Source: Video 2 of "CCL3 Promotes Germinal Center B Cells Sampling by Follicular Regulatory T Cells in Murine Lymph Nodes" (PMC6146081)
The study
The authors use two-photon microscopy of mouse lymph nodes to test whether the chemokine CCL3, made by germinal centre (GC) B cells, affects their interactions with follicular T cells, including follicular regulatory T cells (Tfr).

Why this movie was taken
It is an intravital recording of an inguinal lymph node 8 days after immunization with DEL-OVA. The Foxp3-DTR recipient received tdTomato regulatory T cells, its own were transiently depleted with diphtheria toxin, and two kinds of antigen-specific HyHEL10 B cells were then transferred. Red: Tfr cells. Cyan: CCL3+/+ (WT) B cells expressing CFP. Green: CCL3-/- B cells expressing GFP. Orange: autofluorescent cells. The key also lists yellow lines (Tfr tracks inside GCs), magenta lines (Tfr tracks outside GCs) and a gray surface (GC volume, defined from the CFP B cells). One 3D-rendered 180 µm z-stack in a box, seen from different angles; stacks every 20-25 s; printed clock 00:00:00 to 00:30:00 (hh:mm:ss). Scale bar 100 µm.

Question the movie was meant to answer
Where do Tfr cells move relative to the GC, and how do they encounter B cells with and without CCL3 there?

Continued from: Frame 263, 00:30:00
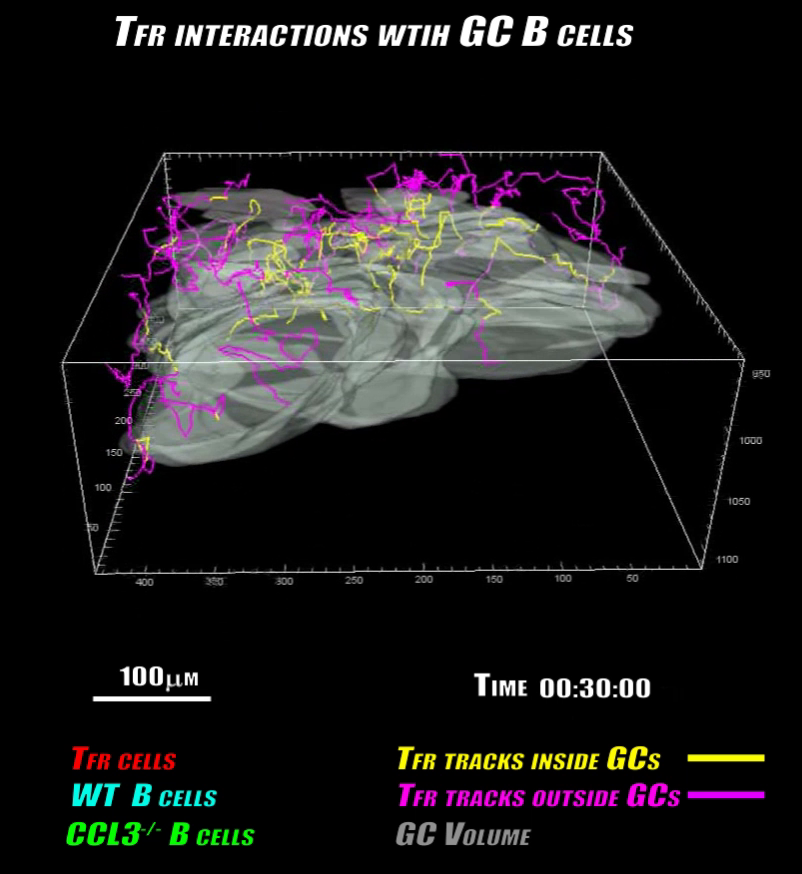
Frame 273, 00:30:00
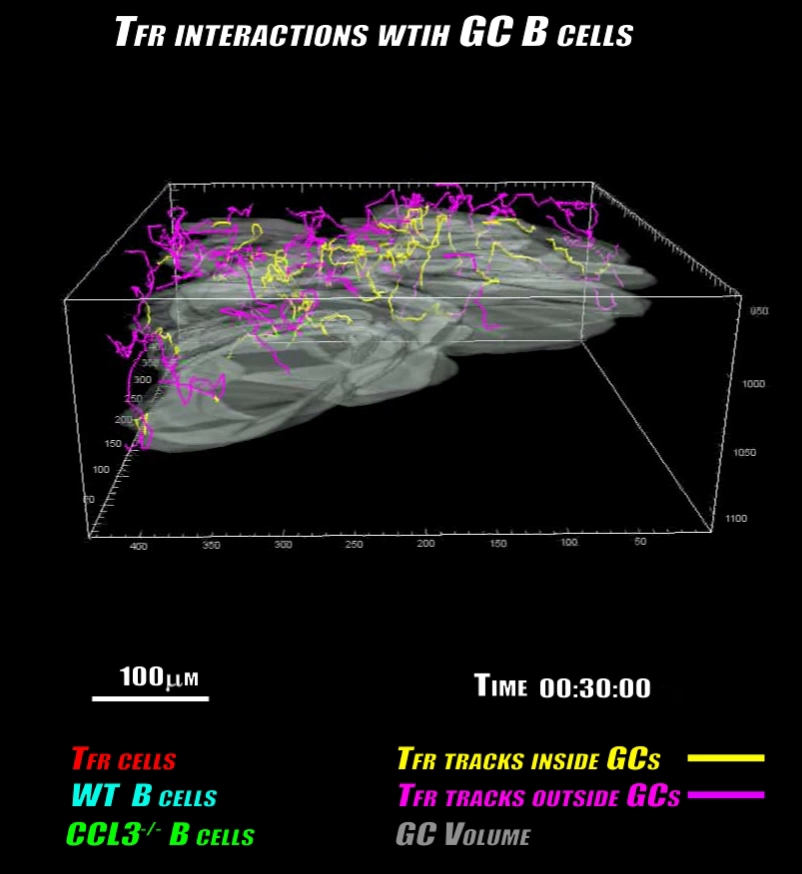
No biological time passes here; the clock stays at 00:30:00 and the view only tilts closer to edge-on, so no cell has moved. The added tilt helps place the Tfr cell that made the looping outside path: its track slides off the lobe's hollow and now overlies inside paths that had appeared beyond it. That shift puts it nearer the upper face of the imaged volume than those paths, so it probably crawled over the GC surface, and my suggestion that it occupied a B-cell-poor pocket is weakened. The path of the flank cell followed from 06:40 to 18:00 also rides up into the band along the upper rim, so that cell too probably crawled over the GC roof while it met B cells of both genotypes.

Several outside paths rise above the GC outline, which supports patrolling along one face with local entry. The view is still oblique, so the thinly tracked body below need not be the deepest part of the GC. The outside-inside-outside path near the lower edge stays joined, again consistent with border crossing. CCL3's contribution is still untested.

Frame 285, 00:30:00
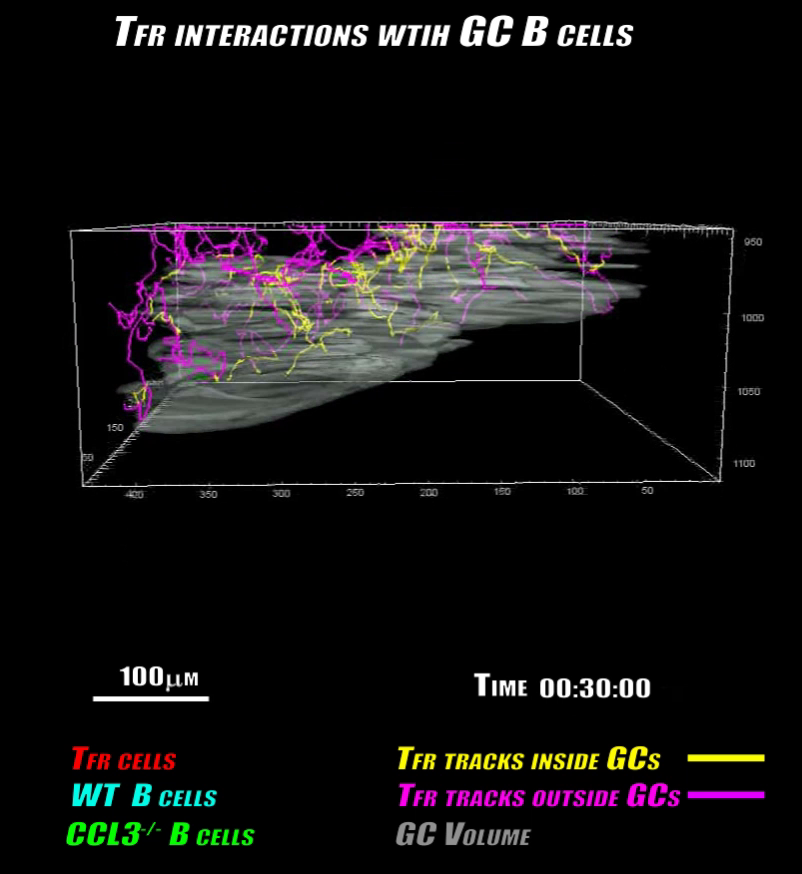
No biological time passes here; the clock stays at 00:30:00 and the view reaches nearly edge-on, so no cell has moved. This angle shows how deep Tfr cells went: several inside paths descend well into the middle of the GC, and only its deepest wedge, on the thicker side, looks nearly empty from this angle. Paths of both classes are still densest toward the upper face.

Many outside paths crowd just above the GC and end near the top of the imaged volume, so cells may be entering from or leaving to tissue that was not recorded. At one flank, outside paths run down through most of the GC's depth and meet a short inside segment near the bottom, suggesting patrol along the side with local entry; several cells may contribute. Other outside paths remain veiled within the GC outline, so they probably lie behind or between lobes. CCL3's role remains untested.

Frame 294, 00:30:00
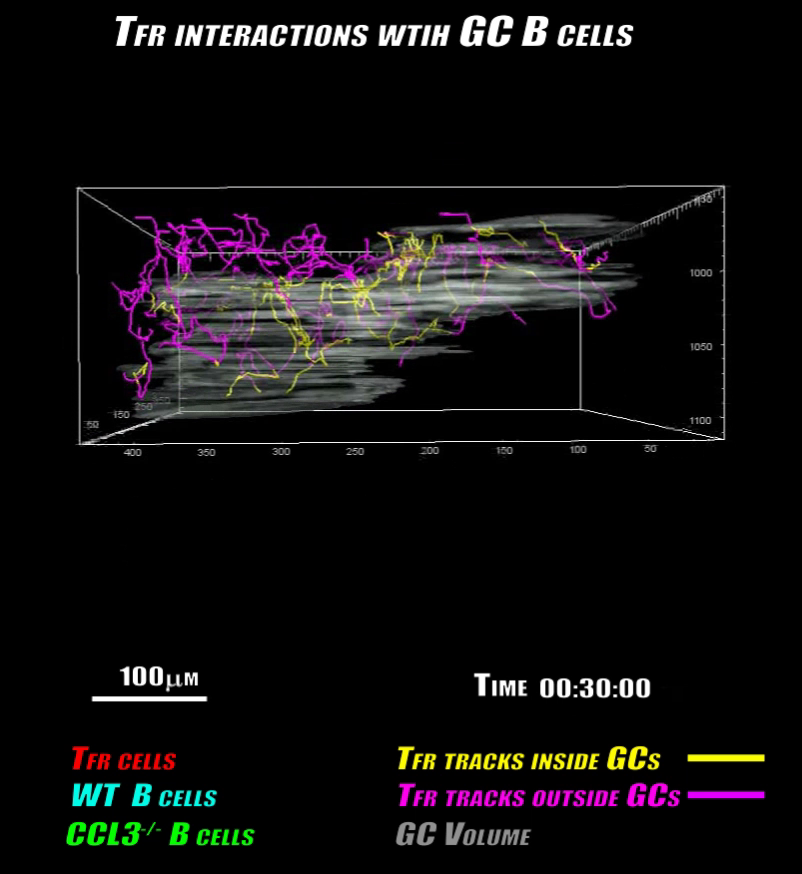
No biological time passes here; the clock stays at 00:30:00 and the view levels to a true side view, so no cell has moved. On the GC's thicker side, Tfr cells form a patrolling layer just above the GC: a band of outside paths about 40 µm deep lies over the GC roof. Inside paths start near that roof and run down among the B cells, so Tfr cells may enter from, or return to, the overlying tissue, probably follicle mantle, though the lines give no direction.

The deepest inside paths now lie much closer to the GC floor, so the empty wedge I described was partly a perspective effect. On this side about half of the inside path lies in the upper third of the GC and about a sixth in the lower third, so Tfr cells, or their detection, thin out with depth. The flank paths still meet a short inside segment near the bottom, supporting entry from the side too. On the thinner side, the GC itself rises close to the top of the imaged volume, leaving little overlying tissue recorded. CCL3's role remains untested.

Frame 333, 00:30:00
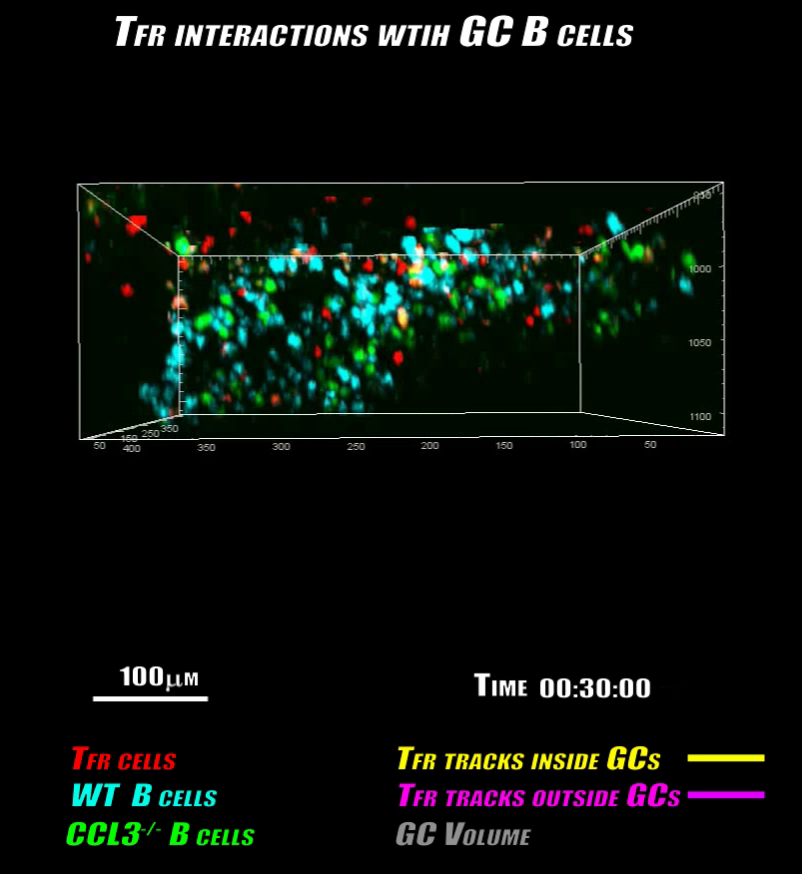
No biological time passes here; the clock stays at 00:30:00 while the cells return and the tracks and GC volume are hidden. Seen side-on, wild-type and CCL3-/- B cells mix through the whole depth of the wedge-shaped GC, from roof to floor. Losing CCL3 therefore has not confined B cells to one layer, and Tfr cells can meet either genotype at any depth they reach.

Several Tfr cells sit above the B-cell mass, where few B cells are seen, matching the patrolling layer in the tracks. Others lie among the B cells, and one bright cell sits at the underside near CCL3-/- cells. Only faint tdTomato spots appear near the floor, where B cells also look dimmer, so weaker detection at depth probably exaggerates how sparse deep Tfr cells are. Autofluorescent cells are concentrated along the roof and one flank, so some paths there could still be tracking errors. Contacts and any effect of CCL3 remain unproven in this single view.

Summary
Eight days after immunization, wild-type and CCL3-/- HyHEL10 B cells share one lobed germinal centre (GC), while much scarcer tdTomato+ regulatory T cells patrol around it and make limited excursions inside. B cells of both genotypes rearranged within minutes while the autofluorescent cells stayed almost fixed, so the shifts reflect crawling rather than tissue drift. One regulatory cell, followed from 06:40 to 18:00, crawled at about 10-13 µm/min with a brief pause, then lay against a CCL3-/- B cell (12:00-14:20) and against wild-type B cells (14:40-18:00). Its path was later classed as outside the GC throughout, so it probably passed over the GC roof. Regulatory cells in the upper B-cell area crowded a fixed autofluorescent cell until about 18:40. Later, one sat between a wild-type and a CCL3-/- B cell (22:40-24:00), and another at the flank lay against a CCL3-/- B cell (25:40-28:00). At 30:00, the added tracks and GC volume showed border crossing, short winding inside paths clustered in the upper GC, and many outside paths around its roof and flank. B cells looked sparser by the end, probably from weaker detection, because every signal dropped together.

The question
Partly answered. Tfr cells move mostly around the GC, enter it locally and sometimes leave again; inside segments are about a fifth of the drawn path. The 30:00 track and volume views show this best, especially the outside-inside-outside path near the lower edge, which stays joined as the view tilts. Cell views between 12:00 and 28:00 suggest encounters of roughly one to three minutes with each genotype, although the clearest flank encounters fall on outside paths. The final side view shows both genotypes mixed through the GC's depth. CCL3 production by the B cell itself is therefore probably not required for an encounter, although neighbouring wild-type cells could supply it. Whether CCL3 changes contact frequency or duration inside the GC is not answered: apparent contacts are few, projected and uncounted.

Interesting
First, inside paths cluster in the upper GC and become about sixfold sparser in the middle, although B cells are detected there just as densely. Tfr cells may favour one zone, perhaps the light zone, or an entry site. I am fairly sure of the clustering, but not its cause, because detection weakens with depth and the lowest part shows few B cells as well. Labelling follicular dendritic cells (CD35) and imaging cleared nodes would test this.

Second, outside paths form a band about 40 µm deep above the GC roof, and some inside paths start near it. The overlying mantle could be a reservoir from which Tfr cells enter. Confidence is moderate, since the lines lack direction. Time-coded tracks or photoconversion of mantle Tfr cells would show exchange.

Third, tangled outside paths coincide with the nearly fixed autofluorescent clump, and distinct tdTomato+ cells repeatedly come against it. Regulatory cells may be held by macrophages there, but confidence is low to moderate because some autofluorescence could be mistracked. Macrophage labelling, spectral unmixing and a control without tdTomato cells would separate these explanations.

